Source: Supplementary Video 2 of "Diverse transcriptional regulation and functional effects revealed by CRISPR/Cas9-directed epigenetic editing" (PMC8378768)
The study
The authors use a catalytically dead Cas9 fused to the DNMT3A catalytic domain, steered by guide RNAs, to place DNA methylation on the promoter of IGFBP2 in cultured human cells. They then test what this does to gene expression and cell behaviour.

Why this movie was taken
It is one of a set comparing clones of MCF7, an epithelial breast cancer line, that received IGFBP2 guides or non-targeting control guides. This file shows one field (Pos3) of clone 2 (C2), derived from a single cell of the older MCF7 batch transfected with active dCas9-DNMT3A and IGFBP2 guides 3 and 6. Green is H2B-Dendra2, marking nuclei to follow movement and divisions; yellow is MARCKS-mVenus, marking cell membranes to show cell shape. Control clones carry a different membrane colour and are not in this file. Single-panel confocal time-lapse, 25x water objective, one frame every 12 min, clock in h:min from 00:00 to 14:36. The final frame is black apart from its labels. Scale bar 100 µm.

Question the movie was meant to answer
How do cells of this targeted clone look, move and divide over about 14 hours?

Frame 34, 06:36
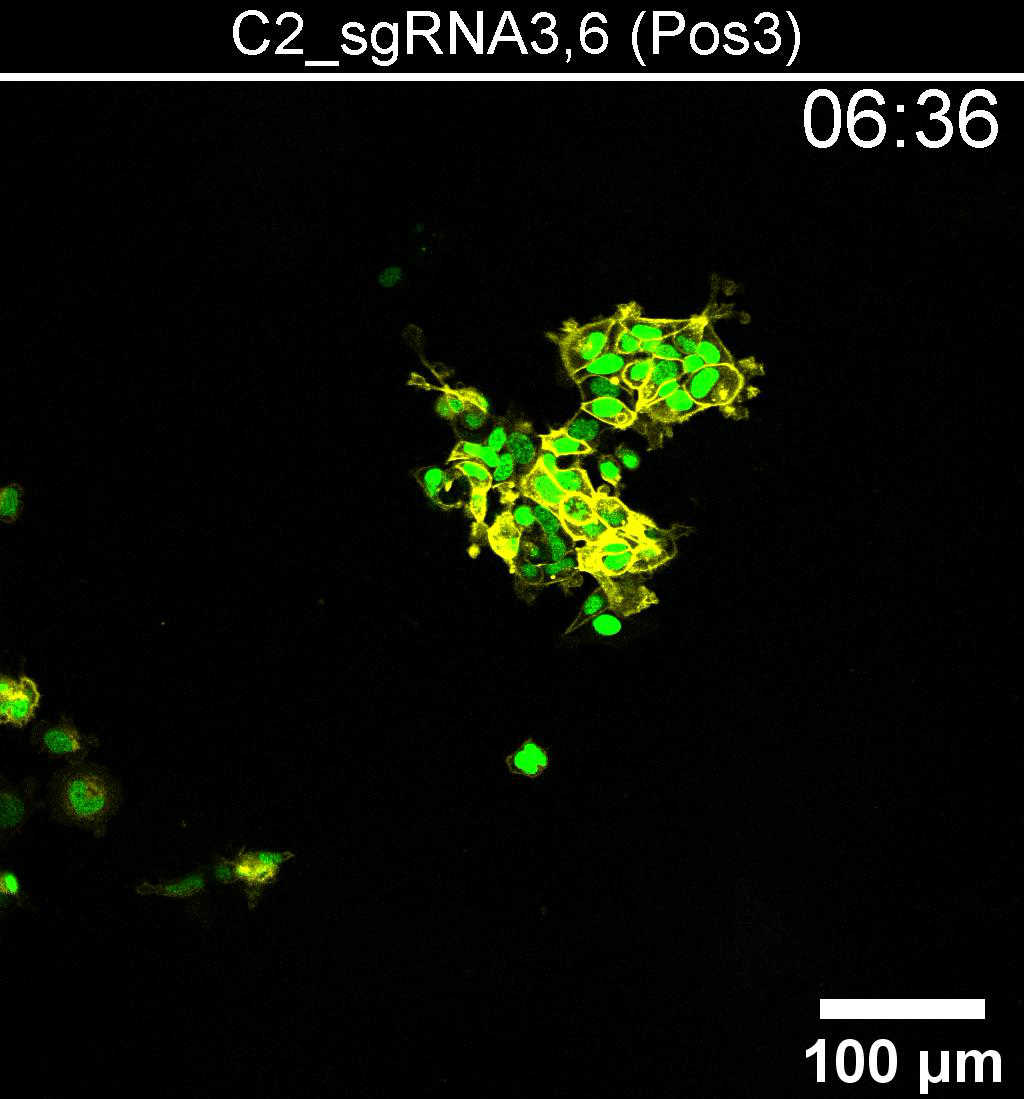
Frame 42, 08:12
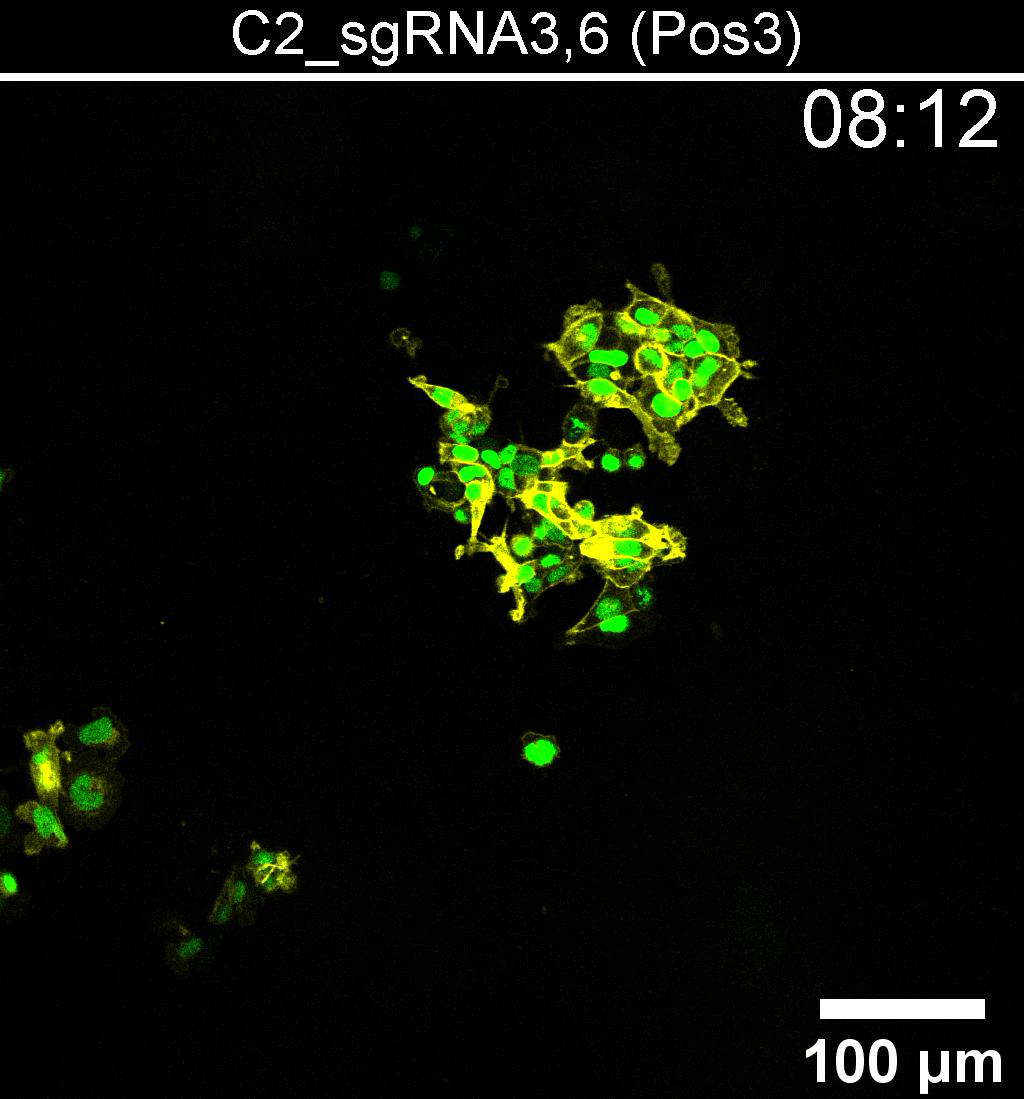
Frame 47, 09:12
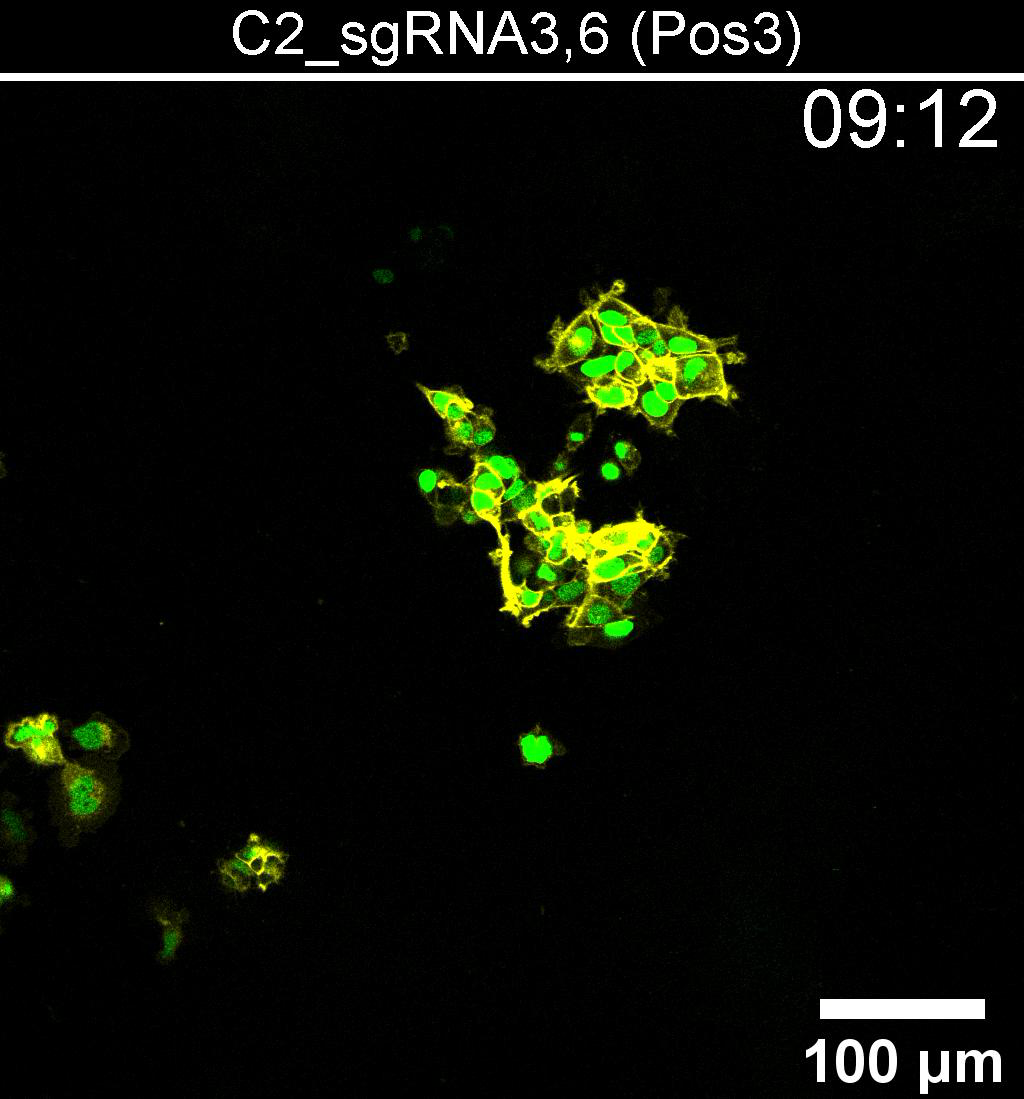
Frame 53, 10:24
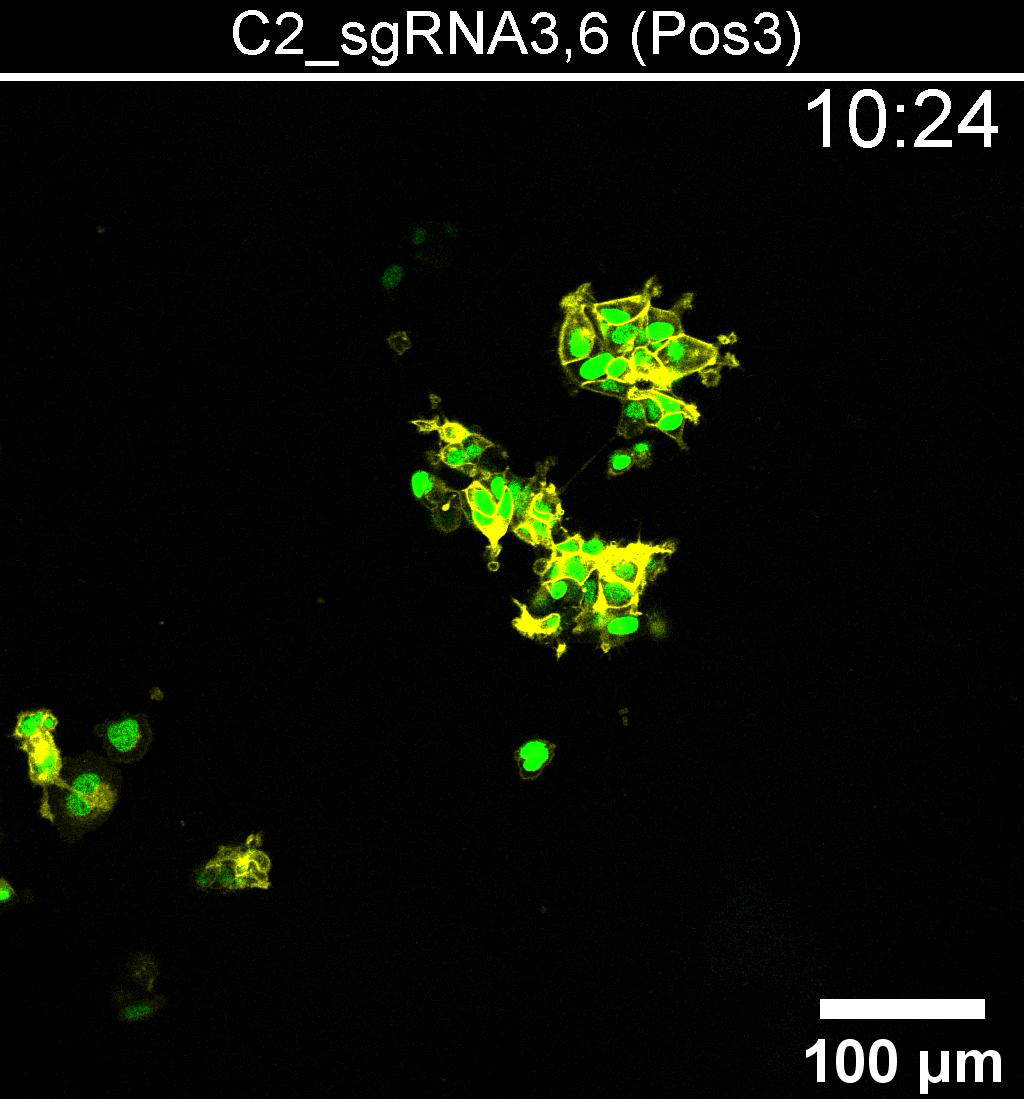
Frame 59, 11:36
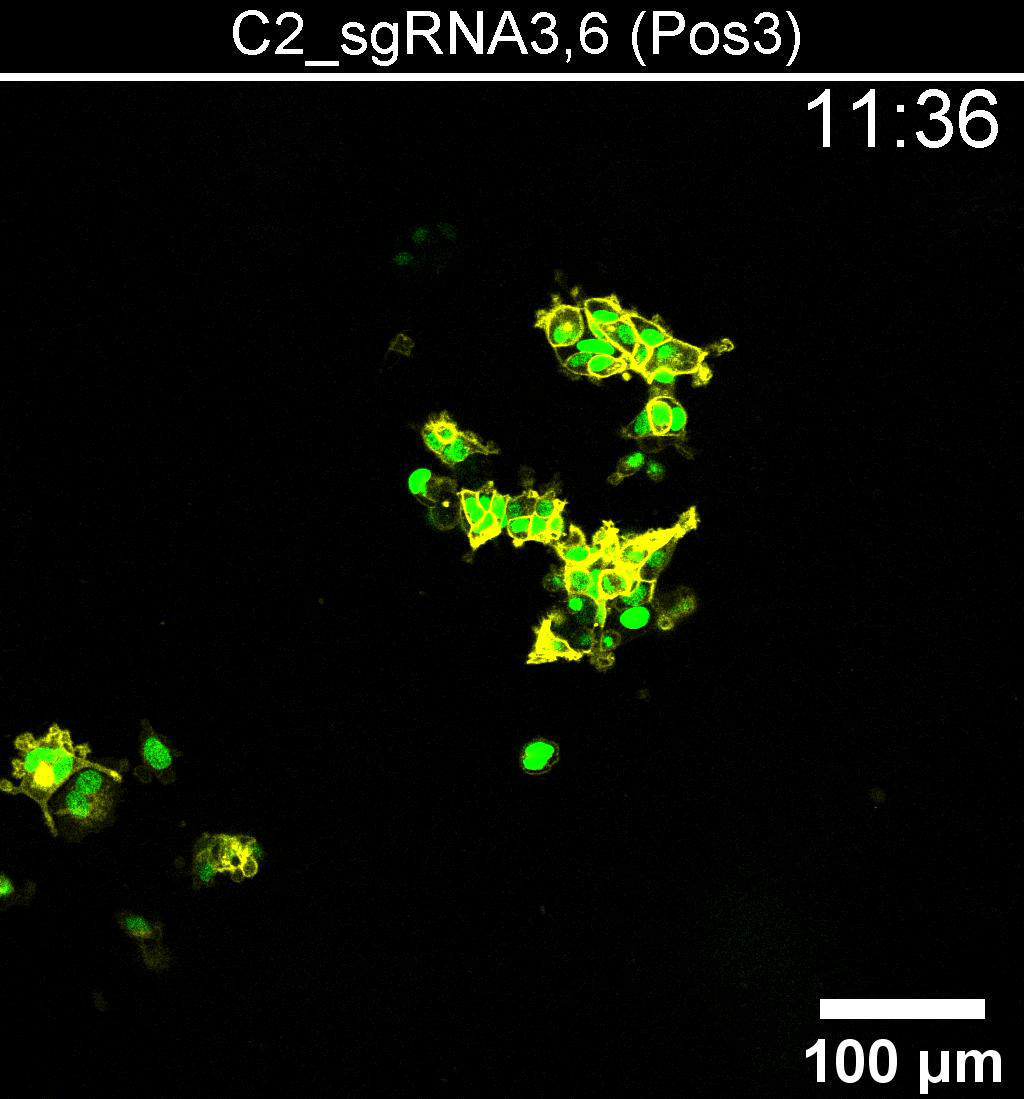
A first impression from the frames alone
A bridging cell enters mitosis, the link between sheets is lost, and its daughters join opposite groups. A dim gap cell lies between the sheets at 06:36, rounds with condensed H2B-Dendra2 by 08:00, and separates its chromatin by 09:12 with one mass toward each side. By 09:48 one daughter lies against the upper sheet and the other against the left-hand cells, with a fine thread between their places at 10:00 to 10:24. Mitotic rounding reduces matrix adhesion in other cells, so division of a single linking cell could cut a weak tissue bridge and share one lineage between fragments. The division axis also runs across the gap, which would fit spindle alignment by earlier stretch or retraction fibres. That rounding caused the separation is inferred from timing in one event.

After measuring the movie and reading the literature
A linking cell divides as cell sheets part
In one event, a breast cancer cell in the last thin link between two sheets rounds up to divide, the link is lost within about half an hour, and its two daughters end up in opposite fragments; but the sheets were already separating, and other links in these movies are lost with no visible division, so division is not shown to be the cause.

The tests come first. The reader said that the idea would fail if the sheets began separating before the cell rounded, or if links fail without mitosis. Both went against it. Tracked distance between the sheets grows from 121 to 130 µm over frames 33-40, before clear condensation, and does not speed up at link loss. Of four clear link losses that I inspected, one had a mitotic cell in the link; a parallel strand, a second neck and a neck in clone 10 were lost without visible condensation. Randomised timing, z-stacks and a block of mitosis could not be tested.

The description itself holds. A dim, flat cell between two sheets of MCF7 cells is followed from early frames. Its chromatin is condensed at frame 41 (08:00), a bar at 43-46, and dividing at 47 (09:12). One daughter reaches the upper sheet by frame 49, the other the left-hand cells by 50-51. A thread about 42 µm long joins their places until frame 55.

The timing is close but depends on how a link is defined. At moderate thresholds the sheets are joined through frame 42 and never from 43; at higher ones the link is gone at frame 40, before condensation is clear; at the lowest, faint contact lasts to about 46-47 and returns as the daughters respread. The narrowest passage was already 2.4 µm at frame 40. The last broad contact lost is the rounded cell's upper edge, and a fibre remains there. Spindle axis, 43-67° from the plate, lies within about 17° of that fibre.

This agrees with known behaviour: mitotic cells shed matrix adhesion, keep retraction fibres that orient the spindle, and respread along them (PMC7614879). Mitotic HeLa, MDCK and MCF7 cells strengthen cell-cell adhesion, which argues against rounding dissolving the junction. MDCK layers can leak beside dividing cells.

My reading: sheet retraction was making the link fail, and rounding may have fixed the final moment in this one event (40%); plain coincidence is at least as likely (45%). Sisters going to opposite groups is seen once. Cause, spindle steering and the nature of the thread are untested. The paper reports migration and protrusions only. What is left as new is the setting: a last linking cell whose daughters part with the two fragments.

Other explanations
1) Coincidence, with retraction alone breaking the link: 45%. For: separation before rounding and no acceleration at loss; higher-threshold link already gone at frame 40; parallel strand lost at 40-41; 3 of 4 clear losses without visible condensation; other mitoses in the colony. Against: the last contact lost is the rounded cell's upper edge, two frames after condensation. 2) Reverse order, loss of spreading helps the cell round: 5% as the main account; a true mitosis follows. 3) Link only leaves the focal plane: 5%; later widening over hours argues against it, but there is no z-stack. 4) Weakened adhesion in the edited clone (CDH1 lowered): compatible with any of these, not testable with one control field. 5) Thread as retraction fibre or membrane tether instead of intercellular bridge: open, about 40:60; its ends lie near both daughters.

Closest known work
Nearest: PMC7614879 (passages read), MCF10A: mitotic cells partly de-adhere, keep retraction fibres that orient the spindle, and daughters respread along them. Same: rounding, fibre, division axis, respreading. New here: only that in 1 event this happened in the last link between two sheets and the sisters went to opposite fragments. PMC11744050 (passages read), MDCK: leaks between dividing cells and neighbours, particularly in telophase; a confluent layer, not fragments. PMC10104879 (passages read): mitotic HeLa, MDCK and MCF7 cells weaken matrix adhesion but strengthen cell-cell adhesion; this speaks against rounding dissolving the junction. PMC7619237 (passages read): interphase shape sets division mode in endothelial cells; these do not fully round. Not opened, abstracts only: PMC7132200, lower E-cadherin in mitotic rounding in flies; PMC4910015, edge retraction correlates with spindle axis. No direct match in searches of titles and abstracts.

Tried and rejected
Optical flow returned no output; patch tracking replaced it. Windowed centroids showed a rise after link loss that patch tracking did not confirm, so no tension or recoil claim is made. Correction to my first version: the isolated nucleus used as a drift control moved by up to about 14 px between frames, including 40-42, so it is a poor control; both sheet patches moved only about 1-3 px per frame then, which argues against a field-wide shift. Tracking error was not estimated, so short-interval rates are uncertain. Bright cells are saturated; 3-15% of the condensed chromatin pixels exceeded 250. The neck cell at 68-69 is rounded with ring-like chromatin after its break, so its cell-cycle state is uncertain; only the absence of visible condensation before the break is claimed. Clone 10 frame 22 is blurred. Mitoses and neck losses were not formally counted or randomised.

